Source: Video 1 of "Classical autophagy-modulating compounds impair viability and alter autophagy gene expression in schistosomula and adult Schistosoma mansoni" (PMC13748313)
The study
The authors expose cultured larval (schistosomula) and adult S. mansoni, BH strain, to compounds known in other organisms to induce autophagy (rapamycin) or inhibit it (bafilomycin A1, chloroquine, spautin-1, wortmannin), and assess viability, appearance, movement and autophagy gene expression.

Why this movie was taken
It is the untreated, medium-only control for a set of schistosomula videos; the others show the DMSO vehicle, each compound, and auranofin as positive control. Schistosomula were made by mechanically transforming cercariae, cultured for 3 days, then kept for 120 h in supplemented M169 medium at about 100 per well. Single panel, transmitted light, no fluorescent marker; the methods give an inverted microscope with a 10x objective and a colour camera. The pink background is not explained. No label, clock or scale bar is visible in the frames supplied; frame interval and playback speed are not stated. The 120 h is incubation time, not movie length. Identification rests on the file name; the frames alone cannot separate this from the DMSO control.

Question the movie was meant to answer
What do schistosomula kept in medium alone look like at 120 h, and how much, if at all, do they move?

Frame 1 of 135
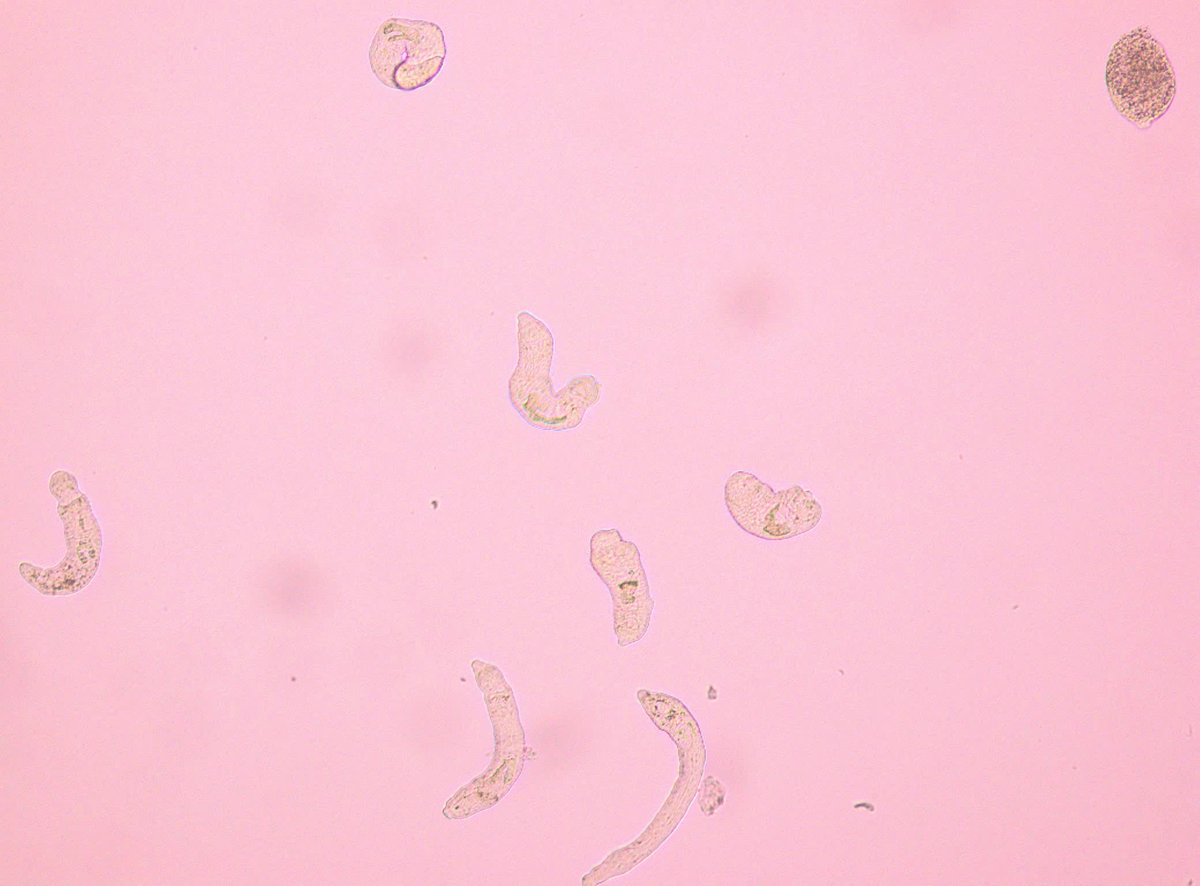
These schistosomula are young larval worms made by stripping the tails from cercariae. Each is covered by a living syncytial tegument, with a thin outer layer of circular muscle and stronger longitudinal muscle beneath it [PMC9062357] and nerves that coordinate them. From work on flatworms, circular muscle squeezes the soft body longer and thinner, longitudinal muscle shortens it, and one-sided contraction bends it. In the host this flexible body lets the parasite work through skin and narrow vessels. Movement, translucency and an intact surface therefore serve together as a readout of health. This medium-only control sets the baseline against which compounds expected to alter autophagy, the cell's lysosomal recycling route, are judged.

After 120 h, seven of the eight worms in view look largely intact, with translucent bodies and continuous outlines; the kidney-shaped one carries a small clear bleb. Their postures differ widely: one is coiled so tightly that its ends overlap, others are folded, stubby or stretched long and slender, which fits muscles held at different phases of contraction. The darker material inside several bodies is probably gut contents, though unstained light cannot identify it. The eighth is an opaque, coarsely granular oval without visible internal structure, probably dead or dying. Whether it was lost during these 120 h or was already damaged by transformation cannot be told. A single frame cannot show who is moving.

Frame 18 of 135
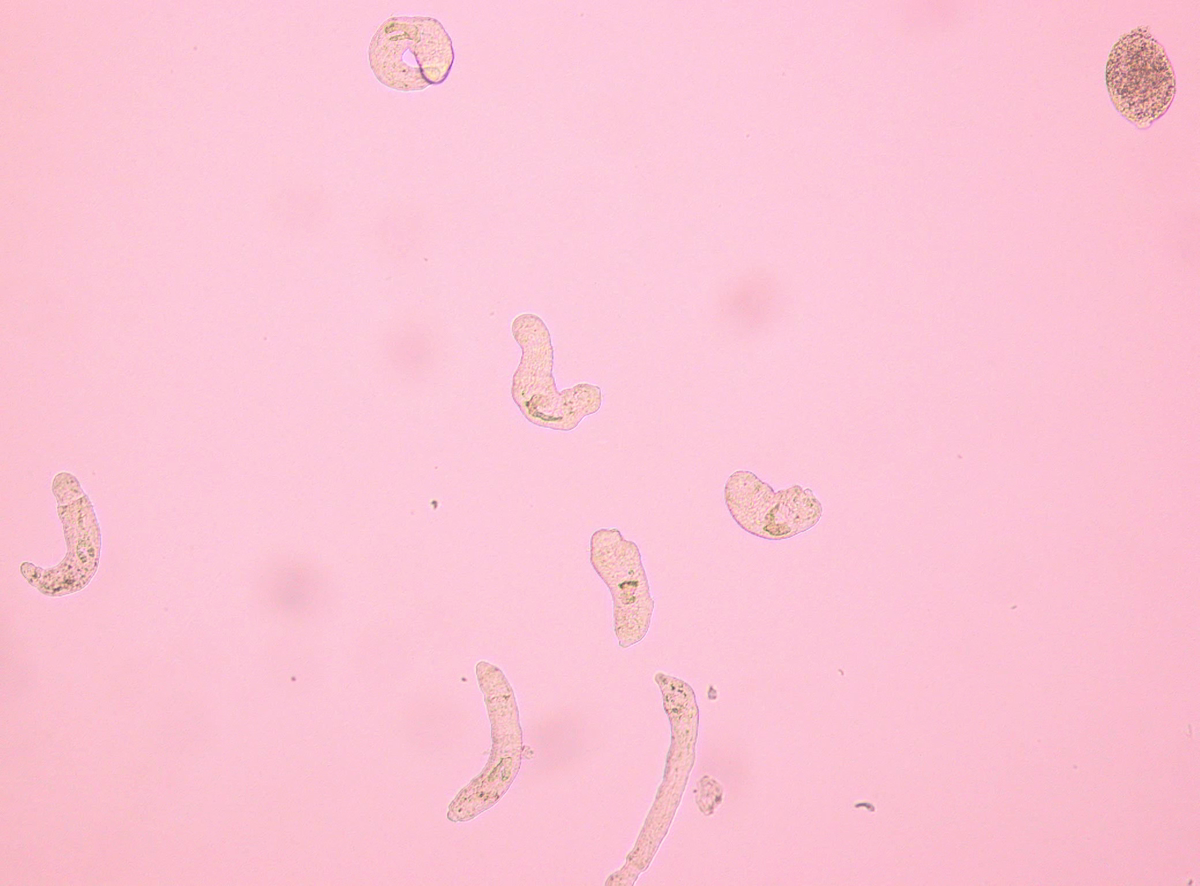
The worms are alive and moving by bending and reshaping in place, not by crawling away. The slender worm shows this most clearly: its curved body straightens steadily and its free end swings over, as expected if longitudinal muscle relaxes on the inner side of the bend, shortens on the outer side, or both. The coiled worm also loosens: its overlapping ends slide apart, so the overlap shrinks and the small gap at its centre widens. The heavy outline of the upper end suggests that it lies raised over the other. Nearby debris stays put, so flow or stage drift cannot explain these changes.

In the V-folded worm and the slimmer worm beside the slender one, a pointed tip becomes blunt and rounded. Local circular muscle has probably relaxed while longitudinal muscle pulled the tip back, a probing-like action, although I cannot be sure these are the head ends.

The worm at the far side shifts only slightly, and the stubby and kidney-shaped worms barely change, so activity is uneven even without drug. Their translucent, intact bodies suggest they are quiet, not dead. The opaque oval stays motionless, which fits the earlier reading that it is dead or dying.

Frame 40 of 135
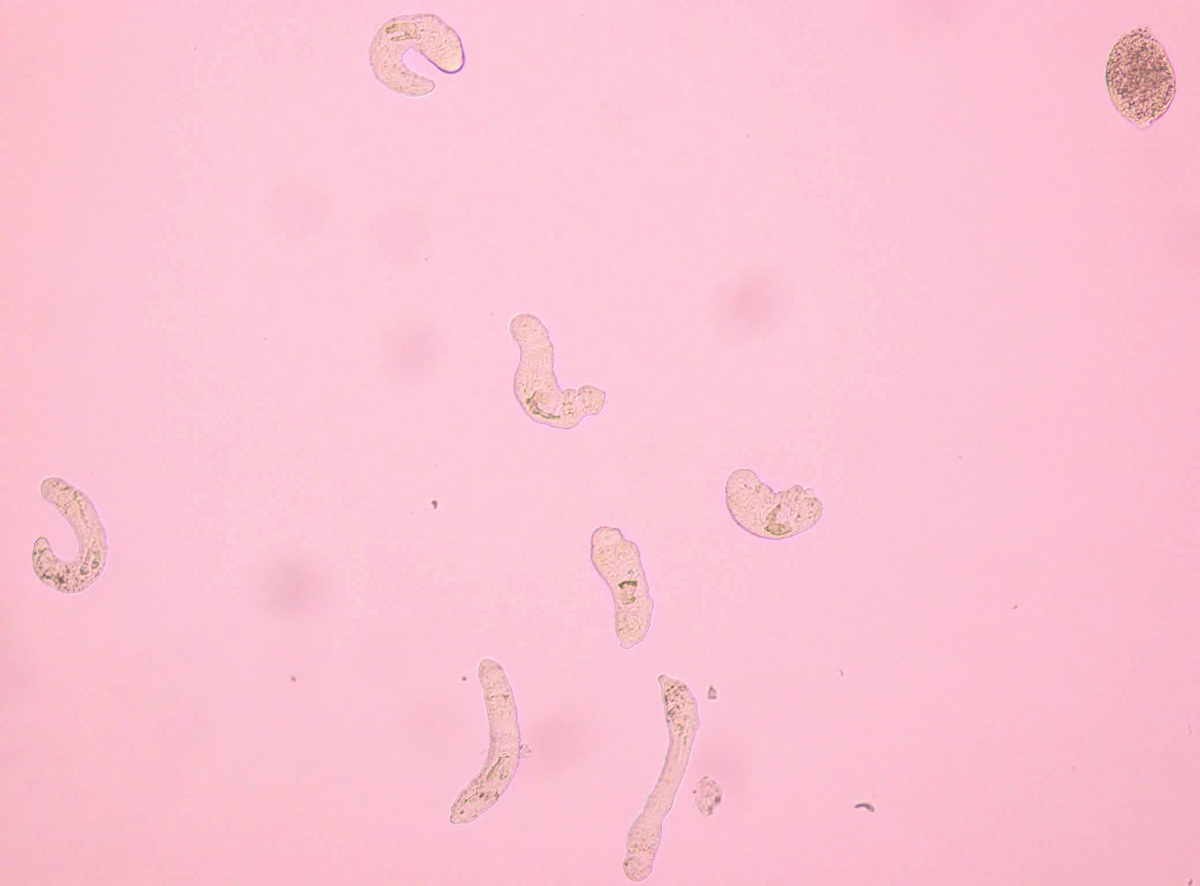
The worms keep working their muscles in separate, locally controlled bouts. The far-side worm, nearly still before, now curls from a J into a tight hook: both ends draw inward, mostly in one quick step midway, and then it largely holds the pose. Longitudinal muscle along its inner side has probably shortened. This supports reading quiet worms as resting between bouts, not dead.

The coiled worm does the opposite, its ends parting gradually until the ring is an open C. The slender worm pulls its far end back into view while its upper end stays put; that lower part becomes shorter and thicker, leaving a narrow waist above. Longitudinal contraction in a body of nearly constant volume would produce this bulge, with circular muscle probably keeping the waist narrow.

The V-folded worm pinches its short arm into a small knob. The slimmer, stubby and kidney-shaped worms barely change, and the opaque oval remains motionless. No worm crawls away.

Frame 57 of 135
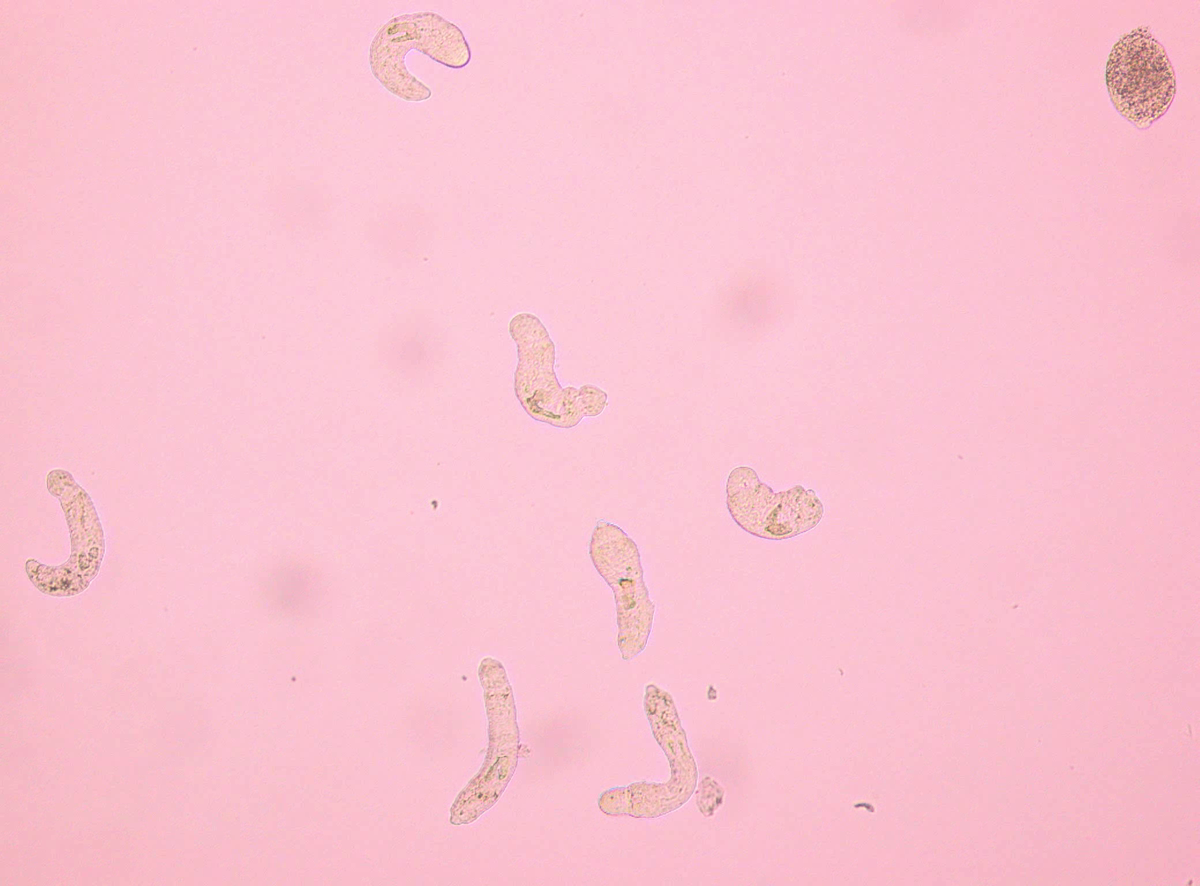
The slender worm now turns its earlier lengthwise pull into a bend. Its body folds steadily at the former waist, the lower half swinging sideways until the worm is L-shaped, while the upper half shifts only a little. The waist fills out and the pointed upper tip becomes blunt. Circular muscle has probably relaxed there as longitudinal muscle shortened along the inner side.

The far-side worm releases its hook early in the interval, its lower arm reaching outward, then mostly holds. A neck again sets off its upper tip, in the same place as at the start. It could be a local ring of circular contraction, but because it returns at one fixed level it may mark the muscular rear edge of the head capsule, which in schistosomula sits at the front end [PMC9062357]. Curling and uncurling show its bends are reversible, not a fixed deformity.

The stubby worm, quiet until now, lengthens and slims near the end. The dark material inside stretches with it, which fits contents of a soft gut being squeezed by the body wall. The C-shaped worm opens slightly; the V-folded, slimmer and kidney-shaped worms barely change, and the opaque oval stays motionless.

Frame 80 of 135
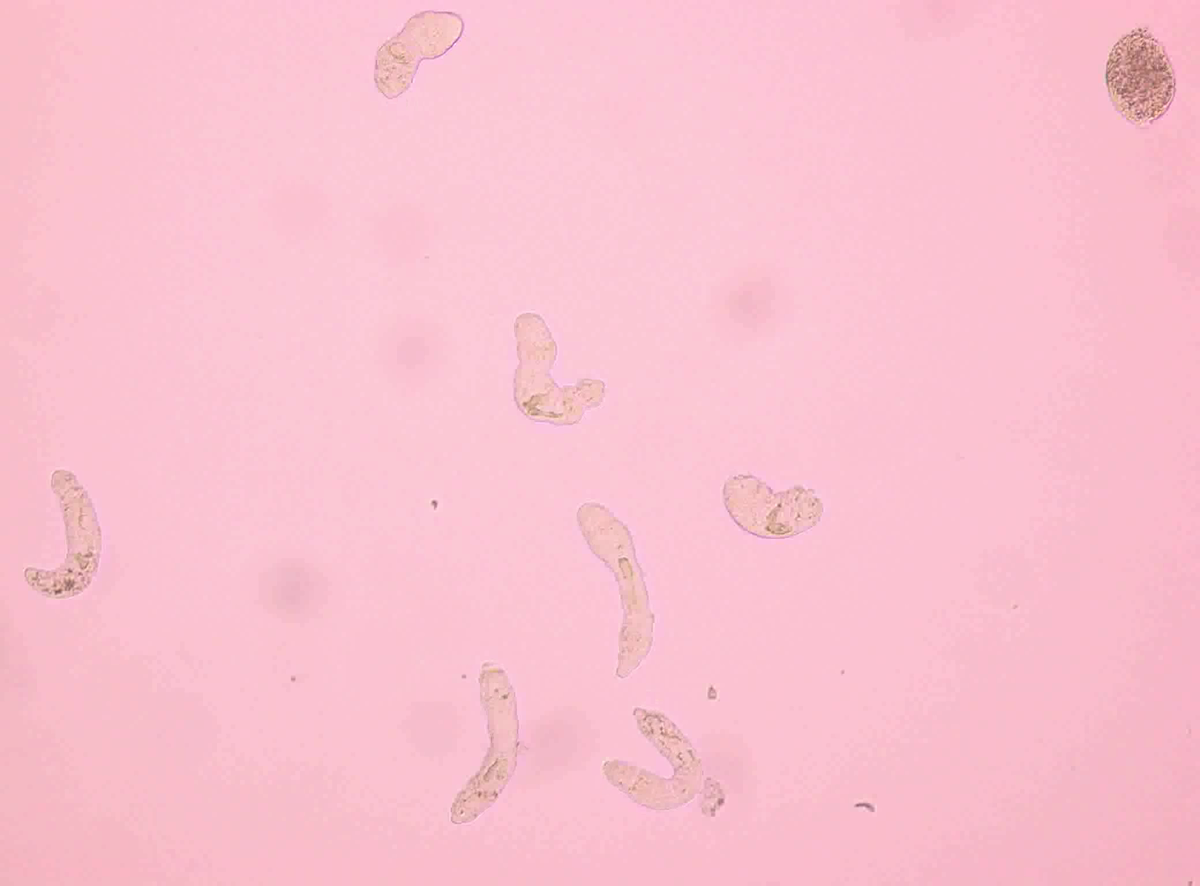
The stubby worm now completes a full stretch. Early in the interval both ends push outward and its upper tip narrows to a point, then the tip rounds off while the body stays long and slim. It becomes about a third longer as its mean width falls by about a sixth, close to what a body of nearly constant volume should do. Circular muscle probably squeezed the body longer, then relaxed at the tip. The dark material inside is drawn from a compact patch into a narrow arch, perhaps part of the forked gut, which supports the idea that its soft contents follow the body wall.

The slender worm keeps closing its bend from an L to a V, now moving both arms. The C-shaped worm changes in two steps: its upper arm first swings outward, opening the C, then the lower arm draws in and thickens progressively, until a short, two-lobed body remains. Longitudinal contraction fits best, although tilting out of the focal plane could exaggerate the shortening.

Late on, the kidney-shaped worm draws in its broader, rounded end, its first clear movement, so its earlier stillness was not paralysis. The V-folded worm's upper arm begins to show a shallow waist. The slimmer and far-side worms adjust only slightly, and the opaque oval stays motionless.

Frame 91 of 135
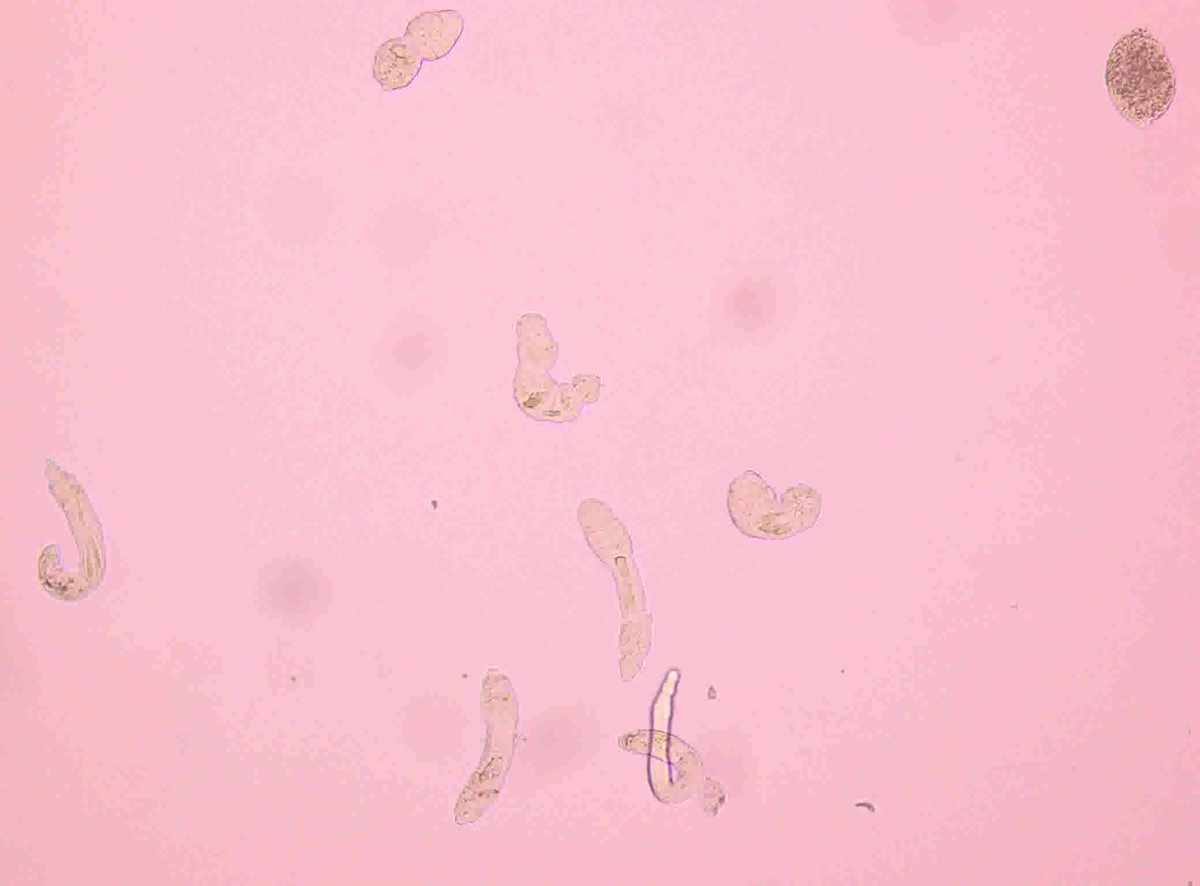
The slender worm carries its fold out of the plane: its two arms close gradually, then in a quick step midway the arm that was its lower half swings up across the other, extends past it and keeps stretching into a thin, pointed finger. The other arm, now lying beneath and visible through it, swings the opposite way. Circular muscle probably squeezes the crossing arm longer, while one-sided longitudinal contraction drives the swing. Its bright interior and heavy outline suggest it has left the focal plane, probably lifting off the well floor, so part of the apparent change in width may be optical. Such reaching would suit a larva that normally probes tissue.

Late on, the far-side worm draws its lower end back into a hook while its upper tip tapers to a point, so curling recurs. The two-lobed worm's waist tightens and its lower lobe rounds, probably by local circular contraction. The kidney-shaped worm deepens its fold late on. The V-folded worm scarcely changes its outline, but the dark streak inside it separates into a compact clump and a small oval, probably soft gut contents pinched apart by the body wall. The slimmer and stubby worms make only small adjustments; the opaque oval remains still.

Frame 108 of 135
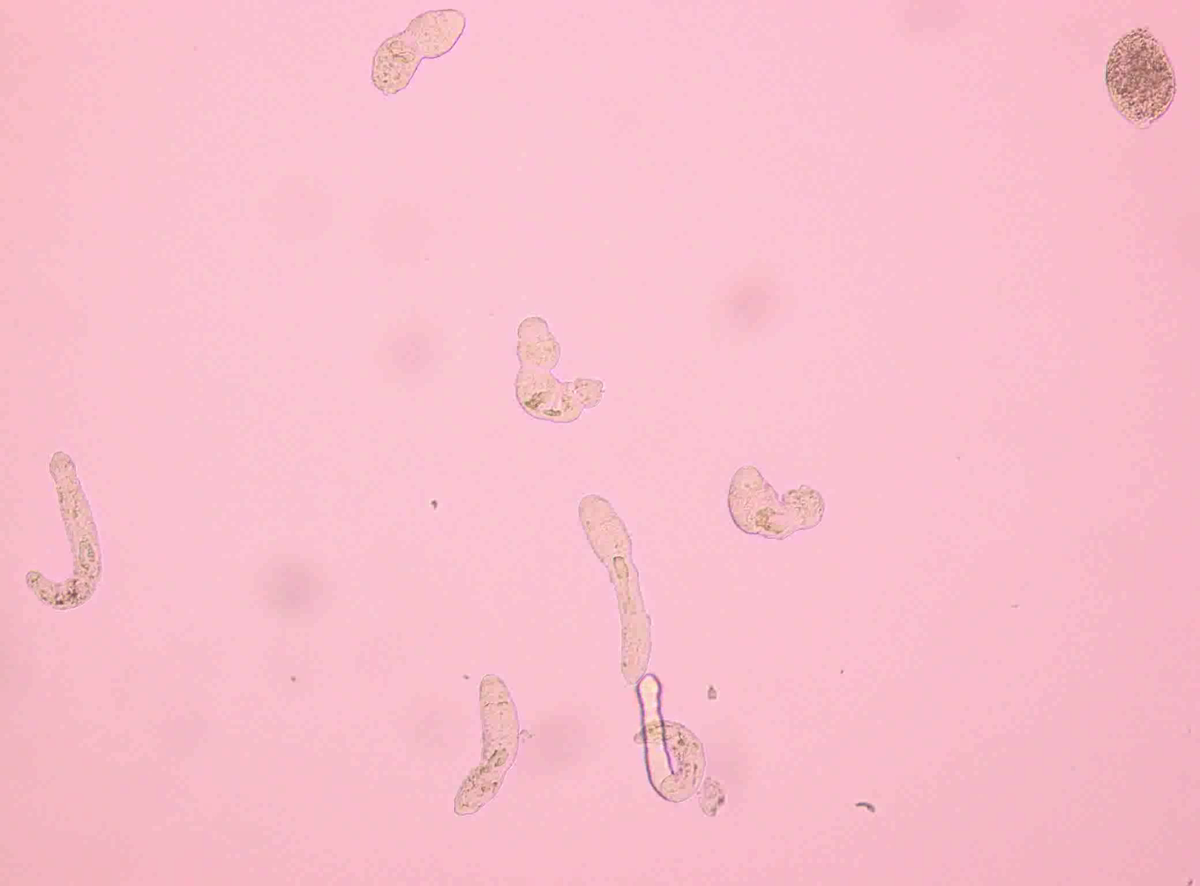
The slender worm keeps its raised arm extended but changes from stretching to sweeping. The arm first lengthens slightly as its pointed tip rounds. It then swings fairly quickly toward the stubby worm and settles with a small knob at its tip, while the arm beneath shortens and curls. One-sided longitudinal contraction probably drives the sweep, with circular muscle pinching below the knob. The two worms end up nearly touching, but because the raised arm still looks out of focus, they may lie at different heights.

The far-side worm's upper tip reaches out, then slowly withdraws and becomes blunt; while it is still withdrawing, the lower hook opens. The staggered start suggests the two ends are controlled partly independently. Local squeezing also shifts elsewhere: the two-lobed worm's waist fills out, and the shallow waist in the V-folded worm's upper arm deepens, though coarse compression before this point hides exactly when. The kidney-shaped worm narrows beside the end opposite its broad one, setting that end off as a knob. The slimmer worm shortens slightly, and the stubby worm smooths its lower end. Seven worms therefore remain muscularly active in medium alone; the opaque oval stays still.

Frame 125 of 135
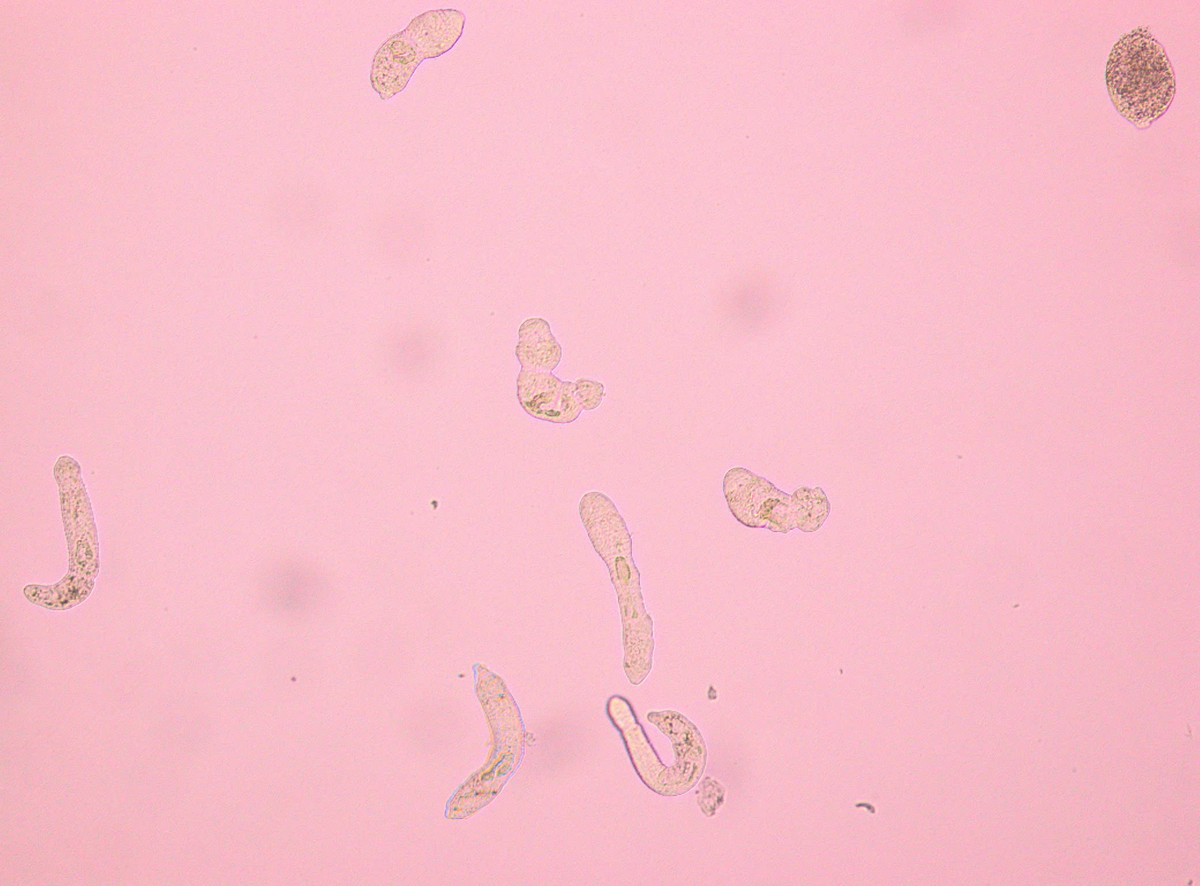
The slender worm reverses its crossing: the raised arm swings steadily back off the arm beneath it and away from the stubby worm, leaving an open U by the end. Longitudinal muscle has probably relaxed along the inside of the bend, shortened along the outside, or both. The arm's interior regains some body texture as its outline softens, which supports the idea that it had lifted and is now settling toward the focal plane. The stubby worm is not dragged along, so the two were probably not attached.

The slimmer worm first pushes a small nub from its blunt tip, then quickly draws that end into a point, lengthening and bending more. Local circular squeezing fits, and shows that it can still probe after a long quiet spell. The kidney-shaped worm gradually unfolds, keeping a narrow neck below its knob, and the far-side worm opens its hook a little further. The V-folded, two-lobed and stubby worms adjust only slightly; the opaque oval stays motionless.

